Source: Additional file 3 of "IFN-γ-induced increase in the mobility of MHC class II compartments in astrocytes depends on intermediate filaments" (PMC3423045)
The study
The authors use live confocal imaging of cultured mouse astrocytes to study the traffic of late endosomes/lysosomes, the compartments that can carry MHC class II molecules. They compare wild-type cells with GFAP-/-Vim-/- cells, which have no cytosolic intermediate filaments, with or without interferon-γ (48 h), and before or after ATP.

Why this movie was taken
It is the GFAP-/-Vim-/- example without interferon-γ and, judging from the file order and caption, before ATP. Cells took up Alexa Fluor 546-dextran for 16 h and were washed for 3 h, to label late endosomes/lysosomes. Single panel; dextran fluorescence is shown white on black. The coloured circles and short coloured lines are not explained; they probably mark vesicles selected for tracking in ParticleTR software and their paths. The red square at top left is also unexplained. Images were taken every 2 s and tracks followed for 30 s (16 frames). No clock or scale bar is visible.

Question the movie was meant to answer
How do dextran-labelled vesicles behave over 30 s in untreated astrocytes without intermediate filaments?

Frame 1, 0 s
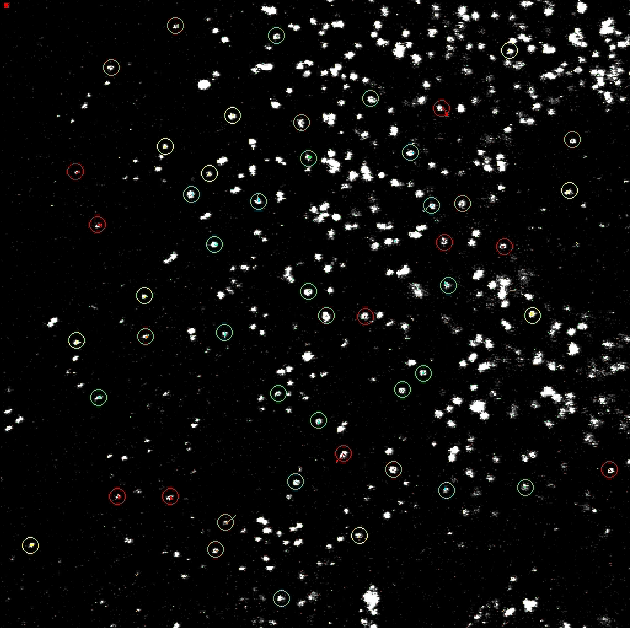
The bright puncta are late endosomes and lysosomes of cultured mouse astrocytes, which have swallowed fluorescent dextran by fluid-phase endocytosis. During the 3 h chase most of it should have passed out of early endosomes into these degradative compartments, where dextran persists because it is not readily digested. In astrocytes, as in other cells, such organelles alternate between confined jiggling and directed runs powered by kinesin and dynein along microtubules. GFAP and vimentin filaments could act as scaffolds, organising tracks or tethering vesicles, or as obstacles. Cells lacking both proteins test which role matters, here without interferon-γ and apparently before ATP. The same compartments can carry MHC class II toward the surface, so their mobility may bear on antigen presentation.

At the start, hundreds of separate vesicles fill the cytoplasm, so uptake and dispersal do not require these filaments. The vesicles crowd into some regions and thin out elsewhere, probably reflecting perinuclear versus peripheral cytoplasm, although neither nuclei nor cell borders are labelled. Fused-looking clumps may be unresolved neighbours. One frame cannot show motion, but the path marks are mostly compact, with few reaching beyond their circles; if they represent whole 30 s tracks, most selected vesicles will stay local.

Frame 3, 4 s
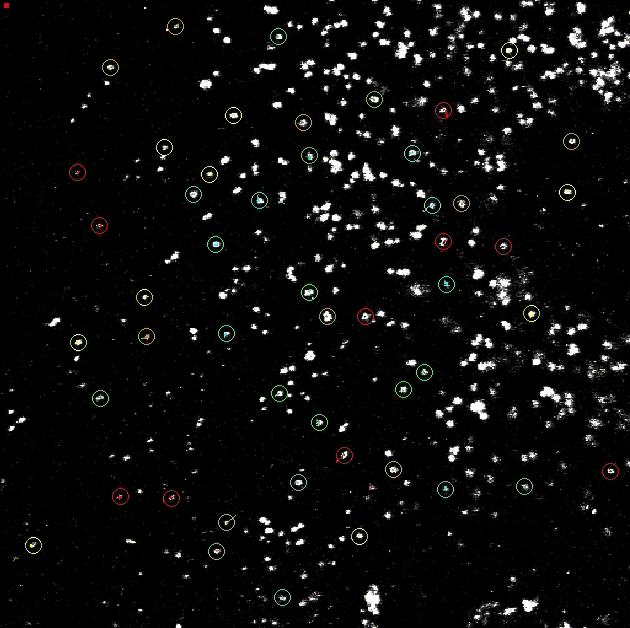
Over these 4 s the late endosomes and lysosomes mostly hold their places. Almost every marked vesicle moves by less than its own width, and the surrounding clusters keep their arrangement. This is what organelles do when they are tethered, paused on microtubules or hemmed in by crowded cytoplasm, so losing GFAP and vimentin has not set the population loose.

Most of even this small movement is shared: vesicles in the sparser cytoplasm and the middle of the field shift together toward the densely filled side, while vesicles within that side barely move or edge slightly the other way. The shift runs along a single axis and fades smoothly across the field, which points to image distortion more than to flowing cytoplasm or motors. One marked vesicle at the edge of the dense upper cytoplasm does move independently: it also goes across the direction of the shared shift, ending a little over half its width away. That is too little to call a directed run.

Most of the longer path marks were already drawn at 0 s, before their vesicles had travelled along them, which supports reading them as whole 30 s tracks.

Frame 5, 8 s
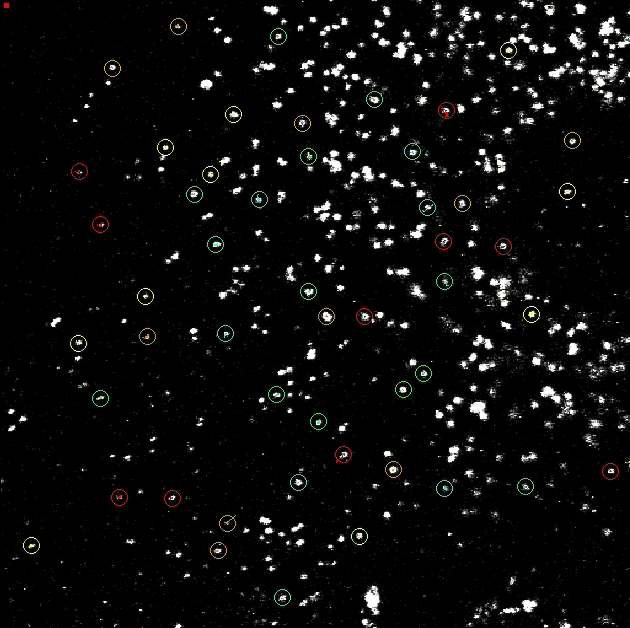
A few late endosomes and lysosomes now move independently while most of the population stays confined. The clearest is a marked vesicle in the upper central cytoplasm: it advances in the same direction over both 2 s steps, covering most of its width, while a marked neighbour only a few vesicle widths away hardly moves. Local drift cannot explain that difference. A short motor-driven step along a microtubule is the likely cause, although two steps cannot exclude a chance excursion within a loose tether. If it is a motor step, such transport can start without GFAP or vimentin.

This vesicle also progresses along its drawn path, about half of which now lies behind it, strengthening the reading of the marks as whole 30 s tracks.

The shared shift has not persisted uniformly. Vesicles in the sparse upper region still edge toward the dense side, but many in the middle slip slightly back, so a steady flow of cytoplasm across the field is less likely than slight wobble or distortion.

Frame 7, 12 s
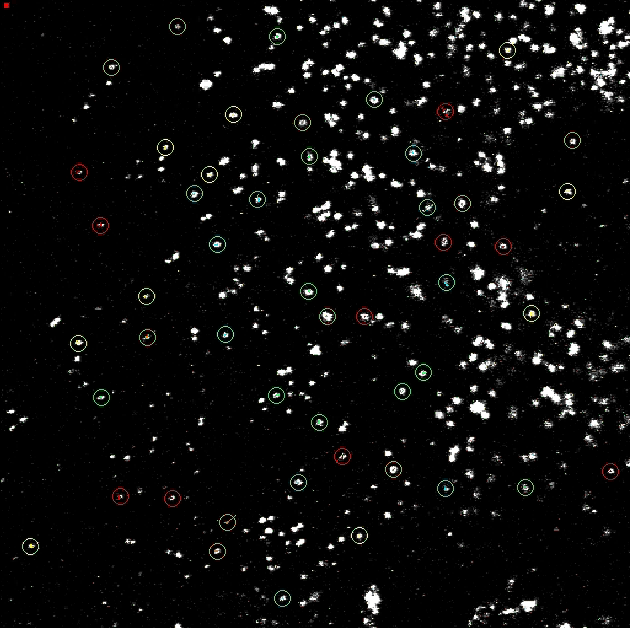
Confinement still dominates: over these 4 s no marked late endosome or lysosome ends more than about a third of its width from where it was, and many do not measurably move. The possible run in the upper central cytoplasm has not become a sustained one, which makes a brief motor step or an excursion within a tether more likely than long-range transport.

Independent movement does continue elsewhere. A large unmarked vesicle, or tight group, just below the centre advances in much the same direction in both steps, about half its width, while its marked neighbours barely shift. Farther below, a marked vesicle steps out along its path, then partly returns. Such reversal fits either opposing kinesin and dynein or recoil of an elastic tether; these frames cannot separate them. If tethers hold the quiet majority, they need not be GFAP or vimentin; microtubules, actin or contacts with other organelles could do so.

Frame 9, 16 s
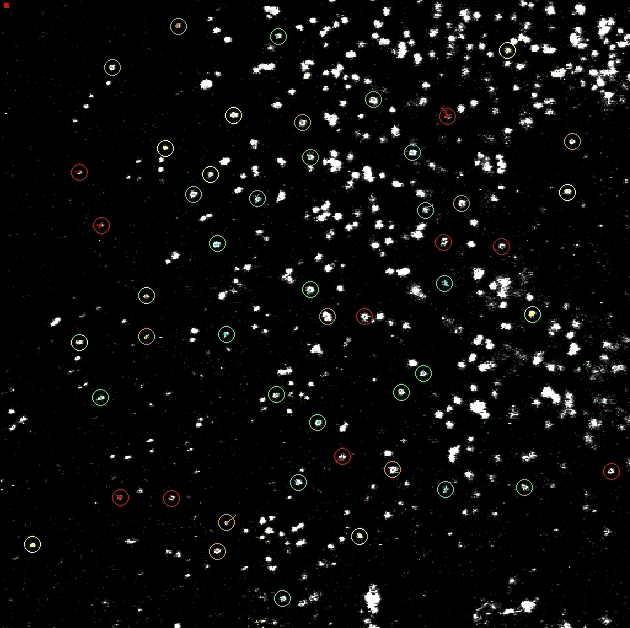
Most late endosomes and lysosomes remain confined, but a few step independently and at different moments. The clearest is a dim marked vesicle at the edge of the dense upper cytoplasm: it advances by well over half its width in the first 2 s, then stays at its new place for the next 2 s. To its lower side, another marked vesicle does the opposite, resting first and then stepping by a smaller amount, while its close marked neighbour hardly moves. Different timing and direction among nearby vesicles argue against bulk drift. This stop-and-go pattern fits brief motor pulls on individual organelles, although jumps within loose tethers could look the same.

A third marked vesicle below them shifts slightly and returns, as a confined organelle would. The vesicle with the longest drawn path, in the sparse lower cytoplasm, barely moves, so its main displacement falls outside this interval. Without GFAP and vimentin, short steps still occur, but none has become sustained transport here.

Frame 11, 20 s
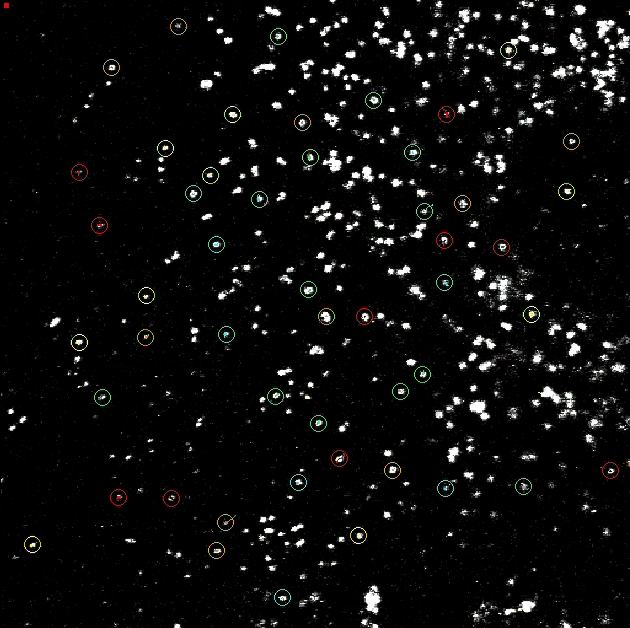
Confinement persists two-thirds of the way through the recording: many marked late endosomes and lysosomes do not measurably move, and none gains much more than half its own width. The farthest goer, in the lower central cytoplasm, takes two short steps, the second turning partly sideways from the first. The turn suits jostling within a loose tether or brief pulls from different tracks. The net movement nevertheless follows the vesicle's drawn path, so a slow, halting motor pull is also possible.

In the upper cytoplasm, one vesicle creeps the same way in both steps while a neighbour rests, then edges the opposite way. Movements this small approach the tracking error, but their opposing directions do not look like shared drift. They could come from brief motor pulls, actin-driven stirring or thermal motion.

The vesicle with the longest path still barely moves. If that mark covers the full 30 s, a rare, brief displacement lies outside this interval, against a mostly quiet background.

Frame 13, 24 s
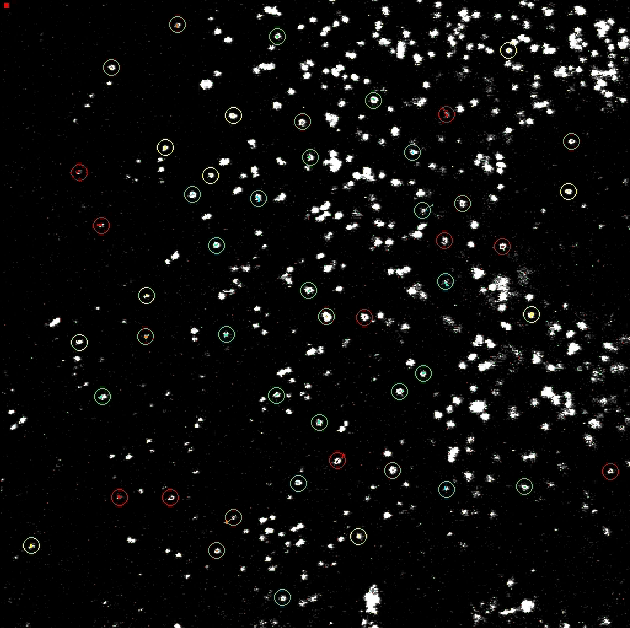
A late endosome or lysosome in the sparse lower cytoplasm now makes the clearest directed run so far. This is the vesicle with the longest path, nearly still until 20 s. It creeps forward in the first 2 s, then moves about twice as far in much the same direction in the next 2 s, covering about two of its own widths in all; it is one of the smaller vesicles. Its marked neighbour stays put, so drift cannot explain the run, and holding a line while speeding up suits a motor on a microtubule better than random jostling. It heads toward the more densely filled side, but without a labelled nucleus or microtubules, kinesin and dynein cannot be told apart. Such a run can therefore start without GFAP or vimentin.

Most of its path now lies behind it, as expected if the marks are whole 30 s tracks. Another vesicle, in the lower central cytoplasm, creeps on along its own path by less than half its width. Just below the centre, the large unmarked vesicle or tight group stretches out, and by 24 s two bright bodies can nearly be told apart. Elsewhere confinement continues: in the upper cytoplasm a marked vesicle shifts slightly and returns, as a tethered organelle would.

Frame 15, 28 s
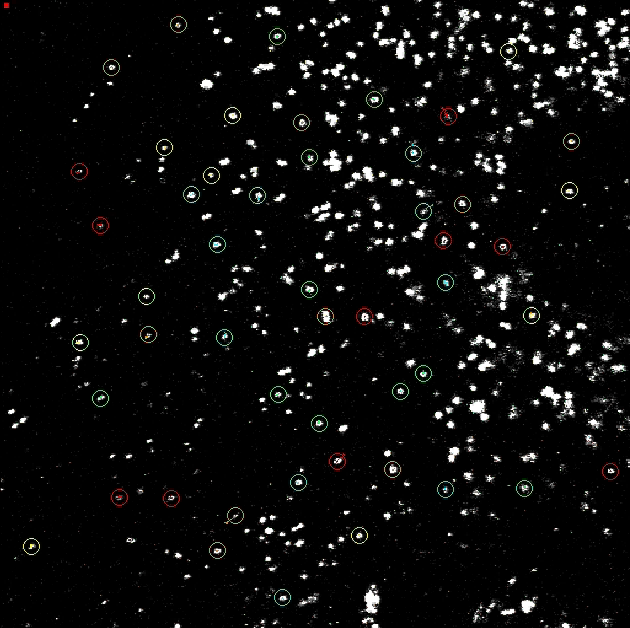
The clearest directed run does not accelerate further: the late endosome or lysosome in the sparse lower cytoplasm keeps to much the same line but slows, adding rather more than half its width in two shrinking steps. Its marked neighbour barely moves, so a motor slowing on its track, or facing drag or an opposing motor, explains this better than drift. Almost all its drawn path now lies behind it, so this transport without GFAP or vimentin is real but short.

Just below the centre, the large unmarked body now resolves into two vesicles of similar size with a dark gap between them. Their combined signal has hardly changed, so the cargo has been parted, not lost. Two neighbours pulling apart is the simplest reading; one organelle dividing is possible.

In the sparser cytoplasm, two vesicles at about the same level each move by roughly a third to half their width, one toward the dense side and the other partly the opposite way. The first moves mostly in the initial 2 s and then nearly rests, while in the upper cytoplasm a dim vesicle does most of its stepping later. Such unsynchronised steps fit local pulls or jumps within loose tethers. Many other marked vesicles hardly move, so confinement still dominates near the end of the tracking period.

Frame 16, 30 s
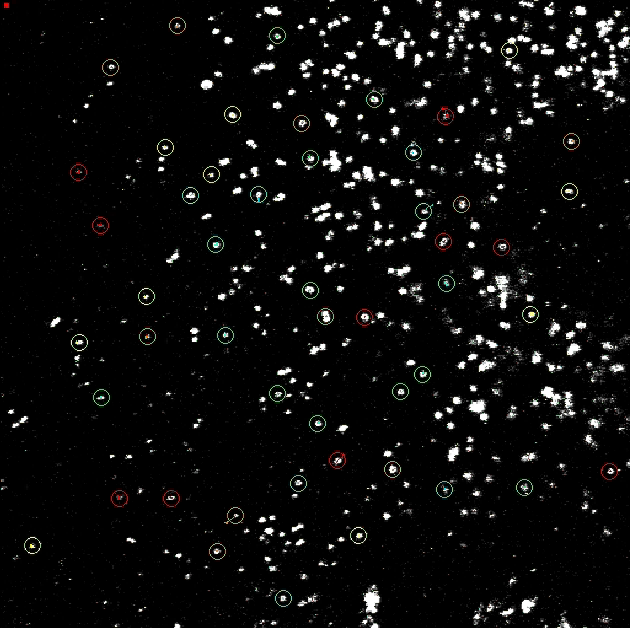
The directed run in the sparse lower cytoplasm has stopped: its late endosome or lysosome makes almost no advance in this last step, after slowing at 28 s. The motor has probably detached or paused, or the vesicle has met an obstacle or tether. Its whole drawn path amounts to about two typical vesicle widths, nearly three of its own, so this was a short burst of transport.

Elsewhere, confinement holds. The farthest-moving marked vesicle, a dim one in the dense upper cytoplasm, shifts sideways by less than half its width, back toward the side where its earlier path lies, which suits jostling within a loose tether better than a sustained motor run. The two large unmarked vesicles just below the centre, apart at 28 s, touch again, so their separation was loose and not yet lasting.

Over 30 s, then, astrocytes lacking GFAP and vimentin keep most of these organelles local: about nine in ten of the roughly 50 marked vesicles end within one typical vesicle width of where they began. Brief, unsynchronised steps and rare short runs are the exceptions. Motor-driven movement probably does not require these filaments, but whether they lengthen, guide or limit it needs the wild-type comparison.

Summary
Late endosomes and lysosomes, loaded with dextran by endocytosis, are spread through astrocytes that lack GFAP and vimentin. In other cells, such organelles alternate between tethering or pausing and kinesin- or dynein-driven runs on microtubules. Here, most stay local throughout 0–30 s, and their overall arrangement persists: about nine in ten of some 50 marked vesicles end within one typical vesicle width of their start.

From 0 to 6 s, vesicles in the sparse cytoplasm share a small shift toward the dense side, then stay put. The shift follows one axis and fades across the field, so it is probably imaging distortion. Individual vesicles also step independently. One near the dense cytoplasm advances by 8 s and has turned by 16 s. Another creeps gradually until about 24 s. A third, in the lower central cytoplasm, moves mainly between 18 and 26 s and then stops. The clearest run begins after 20 s, covers about two typical vesicle widths, slows by 28 s and has stopped by 30 s.

Stop-and-go timing suggests brief motor pulls against tethers or crowding, though neither motors nor microtubules are labelled. No marked vesicle crosses the cytoplasm.

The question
Untreated astrocytes without GFAP and vimentin keep most dextran-labelled vesicles confined over 30 s. Five marked vesicles gain between one and about two typical vesicle widths, by a short run, separate steps or slow creep. Comparing 0 s with 30 s shows the general confinement; 8–16 s shows independent stepping, and 20–30 s shows the clearest run starting and stopping.

The movie answers the descriptive question fairly clearly, but only partly in quantitative terms. It has no visible scale bar, only some vesicles are marked, the early shared shift lengthens some tracks, and vertical movement is invisible. It cannot show by itself whether filament loss changed mobility. In the companion wild-type movie most marked vesicles are also confined, but one travels about eight vesicle widths in two bursts. That agrees with a review reporting reduced vesicle displacement in GFAP-/-Vim-/- astrocytes [PMC7408014], yet a filament-free cell given interferon-γ also shows one similarly long track, so single movies cannot settle it. The companion ATP movie shows this same field, which supports reading this one as its unstimulated recording.

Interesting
1. A large unmarked body beside nearly still vesicles moves about its own width toward the dense upper cytoplasm by 16 s, stretches by 24 s, and resolves into two similar vesicles at 26–28 s that touch again at 30 s. Their summed signal stays nearly constant. Neighbours may be separating, or one organelle dividing. I am confident of the displacement and the two bodies, but not of the cause. Faster super-resolution imaging with a LAMP1 membrane label would distinguish these.

2. Vesicles reach similar displacements differently: one creeps over about 24 s, while another rests and then runs. This could reflect a yielding tether versus motor engagement. Confidence is moderate. Drift-corrected tracking with labelled microtubules, plus nocodazole or dynein inhibition, would test it.

3. Vesicles in the sparsest cytoplasm are on average smaller and dimmer than those in denser regions. They may hold less dextran or differ in maturity, but focus and cell thickness could explain this: in the companion ATP movie of the same field, dense-region vesicles sharpen during the recording. Confidence is low. Z-stacks with pH, cathepsin and nuclear labels would help.

